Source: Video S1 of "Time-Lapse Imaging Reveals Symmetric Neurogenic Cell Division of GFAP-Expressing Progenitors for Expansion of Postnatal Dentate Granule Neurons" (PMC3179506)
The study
The authors culture 350 µm hippocampal slices from early postnatal (about P4–6) transgenic mice on collagen-coated glass-bottom dishes, follow individual fluorescent cells in the hilus and subgranular zone of the dentate gyrus by confocal microscopy, then fix and immunostain the slices to ask what those cells become.

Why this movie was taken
It is an example of one followed cell in an untreated slice. eGFP is driven by the mouse GFAP promoter and marks astrocyte-like progenitors; it is shown in greyscale in a single panel. White arrowheads mark the cells being followed. Z-stacks were taken with a 40× objective every 2 or 4 h, with slices kept at 34 °C between time points. The printed clock runs from −2 to 10 hr, relative to a reference time chosen by the authors; 7 frames suggest 2 h steps. No scale bar is visible in the frames seen.

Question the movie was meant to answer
What does a GFAP-eGFP+ cell do over these hours, in number, shape, position and brightness?

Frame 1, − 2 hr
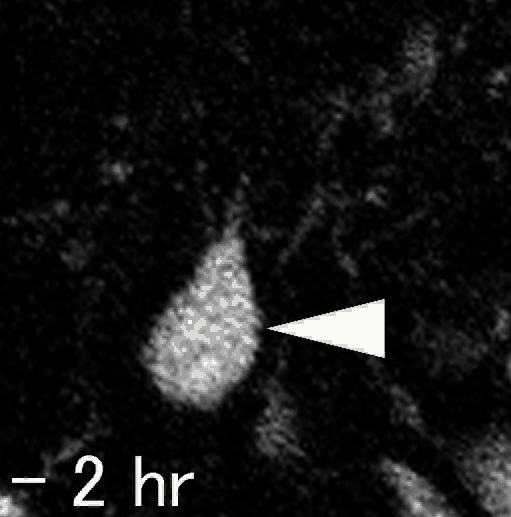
The early postnatal dentate gyrus is still building its granule cell layer, and the followed cell belongs to the astrocyte-like population that helps supply it. From other work, GFAP-expressing progenitors in the hilus and subgranular zone can divide to renew themselves, or give rise to neuronally committed cells or astrocytes. The GFAP promoter drives eGFP here, so brightness reports promoter activity with a lag: the protein is stable, and a daughter or differentiating cell can inherit fluorescence after the promoter shuts down. A bright cell is therefore GFAP-lineage, but not proven to be a stem cell. Repeated imaging of the living slice can show whether this cell divides, moves, reshapes or dims.

Two hours before the reference time, it is a single, interphase-looking cell. Its soma is pear-shaped and tapers into one thin process that soon fades, probably because it thins or leaves the imaged depth; this polarity suits a radial-glia-like or migrating progenitor, and shape alone cannot separate them. eGFP fills the soma without a clear nuclear outline, so chromatin state is unreadable, but there is no rounding or cleavage furrow. Dimmer somata and process fragments nearby suggest that it sits within a network of other GFAP-eGFP+ cells.

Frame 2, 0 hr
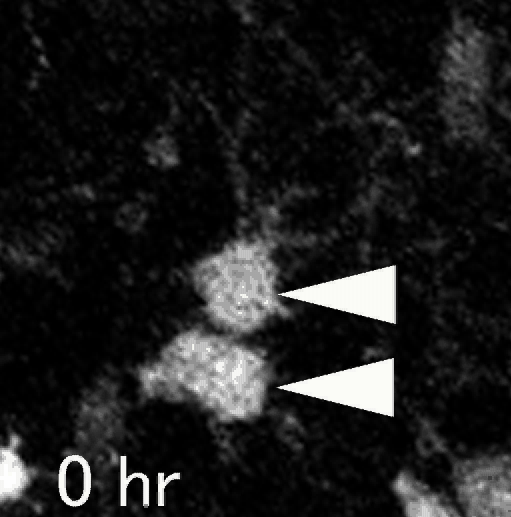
The progenitor has divided: two smaller eGFP+ somata now abut where the single pear-shaped cell stood, so the authors' zero apparently marks the division. The similar brightness of the pair fits a mother splitting its cytoplasmic eGFP. A neighbour moving in is less likely, because no comparably bright cell lay close by and the large mother soma is gone. Rounding, chromosome segregation and furrowing all fell between the two time points, as expected if mitosis takes about an hour or less.

The daughters lie along the mother's long axis, so the cleavage plane probably cut across it. The upper daughter sits on the side of the old process, and a long, very thin fibre now runs up to its top from that territory. In human cortex, radial glia keep their fibre through mitosis; it thins until almost undetectable, then one daughter retains it (PMC5290330). The fibre here could be such an inherited process, although it was not traceable at −2 hr and may belong to a neighbour. The lower daughter has a short, blunt protrusion to the side. The two somata still touch at one point, and a residual midbody bridge cannot be excluded. Inherited eGFP makes both look alike, so it cannot yet show whether their fates differ.

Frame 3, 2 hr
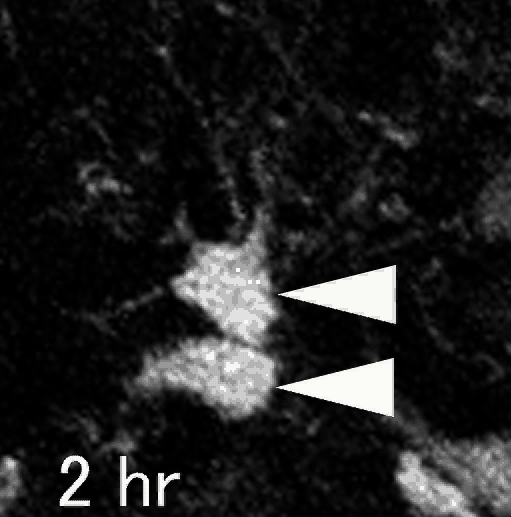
The two daughters are leaving their compact post-mitotic shape and re-spreading, while still pressed together. The upper one has become angular: a stubby extension rises from one shoulder toward a faint strand, a short separate stub lies off the other shoulder, and a side corner points at a thin, forked fibre with a small dim gap before it. Between the two shoulders, the long thin fibre seen at 0 hr still runs from the mother's old process territory to the top of this daughter, a little clearer than before, so it is a stable structure and not a new outgrowth of this interval. The lower daughter has drawn its blunt lateral protrusion into a slimmer taper, so the siblings now point in different directions. Cells generally flatten and extend processes after mitosis as actin and microtubules reorganise, which probably drives this change.

The short extensions may be new, or parts of the mother's arbor refilling with eGFP; the forked fibre may also belong to a neighbour. A slight shift in imaging depth could reveal some of them, since surrounding structures changed too. Neither daughter has migrated away, and both remain similarly bright. The differing shapes could foreshadow different fates, but at two hours they may equally reflect which processes each inherited.

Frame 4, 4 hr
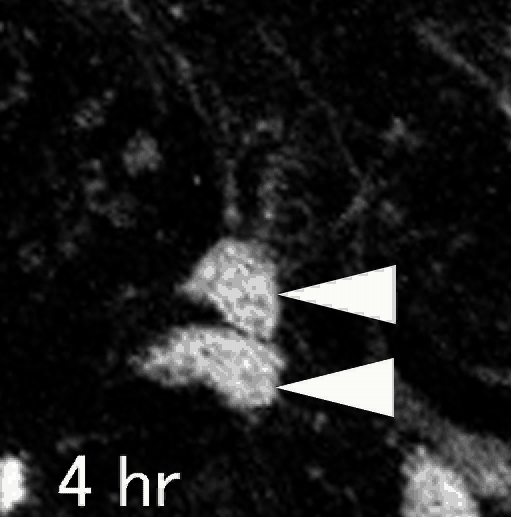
The two daughters remain a pair, still touching and similarly bright, so neither has migrated away, divided again or visibly lost its inherited eGFP in the four hours since division. Their shapes are diverging modestly. The lower daughter has refilled its lateral taper into a broader lobe, making a curved soma that fits against its sibling, probably as cytoplasm moves into the protrusion. The upper daughter is now a smoother wedge: its stubby extension no longer reaches the soma, though its side corner persists. The long thin fibre still comes down to its top from the side of the mother's old process, ending in a small swelling just short of the soma, and a fainter strand runs beside it.

The upper daughter may have retracted short-lived protrusions while the long fibre stayed. The forked fibre has vanished too and neighbouring cells look different, so a shift in imaging depth could also explain the losses. The thin dim line between the somata fits two closely apposed membranes, but cannot show whether abscission is complete.

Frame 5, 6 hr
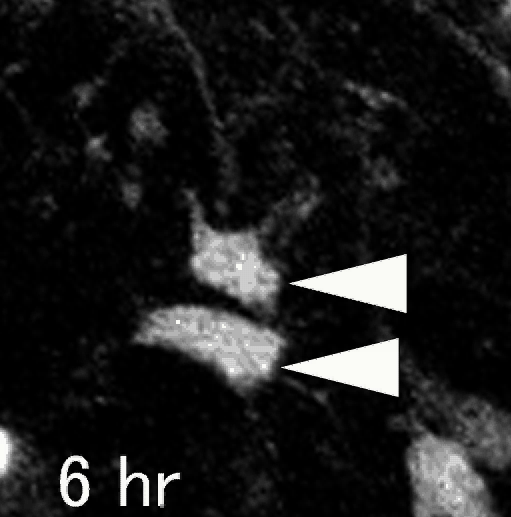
The daughters are loosening their contact and becoming more distinct in shape. The upper one has become more multipolar: its side corner has been drawn in, a short tapered process now rises directly from the same flank, and a fainter strand leaves its other shoulder. These short processes come and go between time points, either because the cell extends and retracts them or because they pass in and out of the imaged depth. Between them, the long thin fibre persists, following the same course toward the mother's old process territory and fading just before it reaches the soma.

The lower daughter has slimmed into a smooth, curved, elongated soma, with faint fibres near its far end that may be its own or a neighbour's. A dark gap has opened between the siblings, though they remain very close at one end. Their centres are no farther apart than at 4 hr, so the gap comes from both somata becoming narrower, and not from either cell moving off. Cytoskeletal remodelling and reduced adhesion could produce this, but so could a slightly different optical level through the cells. The pair and its surroundings shifted together, so there is no migration yet. Both daughters remain bright, giving no sign that either has lost its eGFP, and shape alone cannot assign their fates.

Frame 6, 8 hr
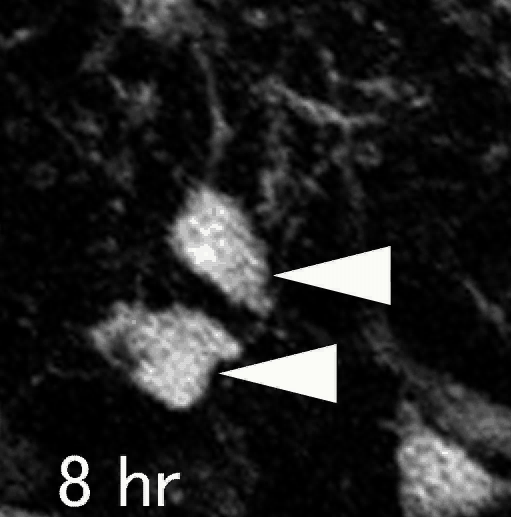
The daughters are now separating: a broad dark gap runs the full length between them, and their centres lie about half as far apart again as at 6 hr. The displacement belongs to the lower daughter, both of whose ends shifted sideways. Measured against the surrounding cells and fibres, it moved by about a third of its length, away from its sibling. The upper daughter kept its place relative to the long fibre above it. This is the best evidence so far of active movement, though one interval cannot exclude local tissue distortion or a depth change.

The upper daughter has mostly elongated, by roughly a quarter, stretching at both ends: one end leans toward the base of the long fibre, the other is a tapered tail beside its sibling. The short flank process of 6 hr has gone, perhaps absorbed into the stretched soma or retracted. The long fibre remains, brighter than before and still separated from the soma by a faint gap. The lower daughter has instead broadened and become angular, with blunt corners. Actomyosin-driven remodelling probably underlies both shape changes, although both somata also look larger, which a shift in imaging depth could cause. Both remain strongly eGFP+, but inherited protein could persist this long, leaving fate open.

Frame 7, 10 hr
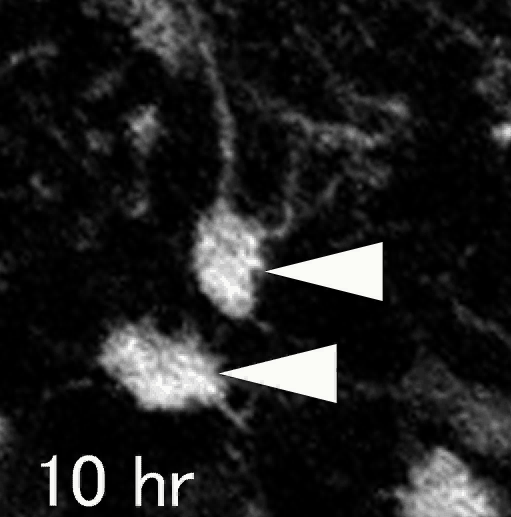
The upper daughter has regained a polarity like the mother's. Its soma has shortened, rounded and turned upright, by about 30°, into line with the long thin fibre, and it now tapers into that fibre without the earlier gap. The fibre has been present in every view since division and is now at its brightest, so this is probably an existing process refilling with eGFP, and not a rapid outgrowth. In human cortical radial glia, the fibre thins during mitosis, is kept by one daughter and then thickens again (PMC5290330); the same may be happening here. It could instead be a process of the bright neighbour above that touches this cell, or have come better into depth. A finer branch curls from the upper daughter's shoulder, where a faint strand lay at earlier times, and a short thread trails from its opposite end.

The lower daughter has withdrawn its blunt corners into a compact, oblong soma with fine edge projections and a thin process pointing away from its sibling; it has no comparable long fibre. The siblings lie about a tenth farther apart than at 8 hr. The upper daughter's slight backward displacement is shared by the neighbours, so it is not retreat, and further migration is unproven. Ten hours after division, both survive, undivided and strongly eGFP+; their fates need later immunostaining.

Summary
GFAP-expressing progenitors help supply the growing dentate gyrus by dividing, after which each daughter must rebuild its shape and place itself in the tissue. At −2 hr the followed cell was a single pear-shaped progenitor tapering into one process. By 0 hr it had divided into two similarly bright daughters lying along its former long axis; mitosis itself fell between time points. A long thin fibre on the side of the mother's old process met or nearly met the upper daughter in every view from 0 to 10 hr, while shorter extensions came and went. From 2 to 4 hr the siblings stayed in contact while their shapes diverged. At 6 hr a gap opened as both somata narrowed, with their centres no farther apart. By 8 hr they had truly separated, mainly because the lower daughter had shifted by about a third of its length relative to the surroundings. At 10 hr the upper daughter had turned into line with the brightened fibre and tapered into it, whereas the lower one was compact, with short, fine projections. Cytoskeletal remodelling and weakening adhesion probably drove these changes. Neither daughter divided again, and stable eGFP may be partly inherited, so brightness does not establish fate.

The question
The movie answers the question partly. Number is clear: one eGFP+ cell at −2 hr became two by 0 hr, and both were still present at 10 hr. Shape is also clear for the somata, which changed repeatedly between 2 and 10 hr; the short processes are less certain because imaging depth varies. For position, the centres stayed roughly as far apart through 6 hr, moved about half as far apart again by 8 hr and slightly farther by 10 hr. The 8 hr step exceeds the shift of neighbouring structures, but it is one short step and does not show sustained migration. Both somata stayed bright with no obvious asymmetry, although unknown display scaling prevents quantification. Self-renewal, neuronal commitment and astrocyte fate remain unresolved without immunostaining.

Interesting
First, the daughter nearer the mother's process met or nearly met a long fibre from 0 hr onward and showed a mother-like polarity by 10 hr, while its sibling did not. The fibre roughly doubled in contrast over this time. Radial glia in human cortex keep a fibre that thins in mitosis and thickens again in one daughter (PMC5290330), so this daughter may have inherited the process, and with it an adhesive or signalling niche. Confidence is moderate, because the fibre was not traceable at −2 hr and could belong to a neighbour. Sparse membrane labelling with frequent imaging through mitosis, then staining each daughter for Sox2, Tbr2 or doublecortin, would test this.

Second, the siblings stayed in contact for at least four hours, then separated by 8 hr. Lasting adhesion could time dispersal. Slow abscission is possible but less likely, since embryonic mouse cortical stem cells complete it in about an hour or less (PMC9603694). A pair in another recording of this study still overlapped at 10 hr, so prolonged contact is not unique to this cell. A midbody or cadherin reporter, with N-cadherin or myosin II perturbation, could separate these possibilities.

Third, only the lower daughter clearly changed place between 6 and 8 hr, while the one joined to or touching the fibre held its position and reoriented. The fibre could anchor one sibling and leave the other free to disperse; confidence is low, from a single pair. Drift-corrected three-dimensional tracking every few minutes, with cutting of the fibre by laser, would test this.

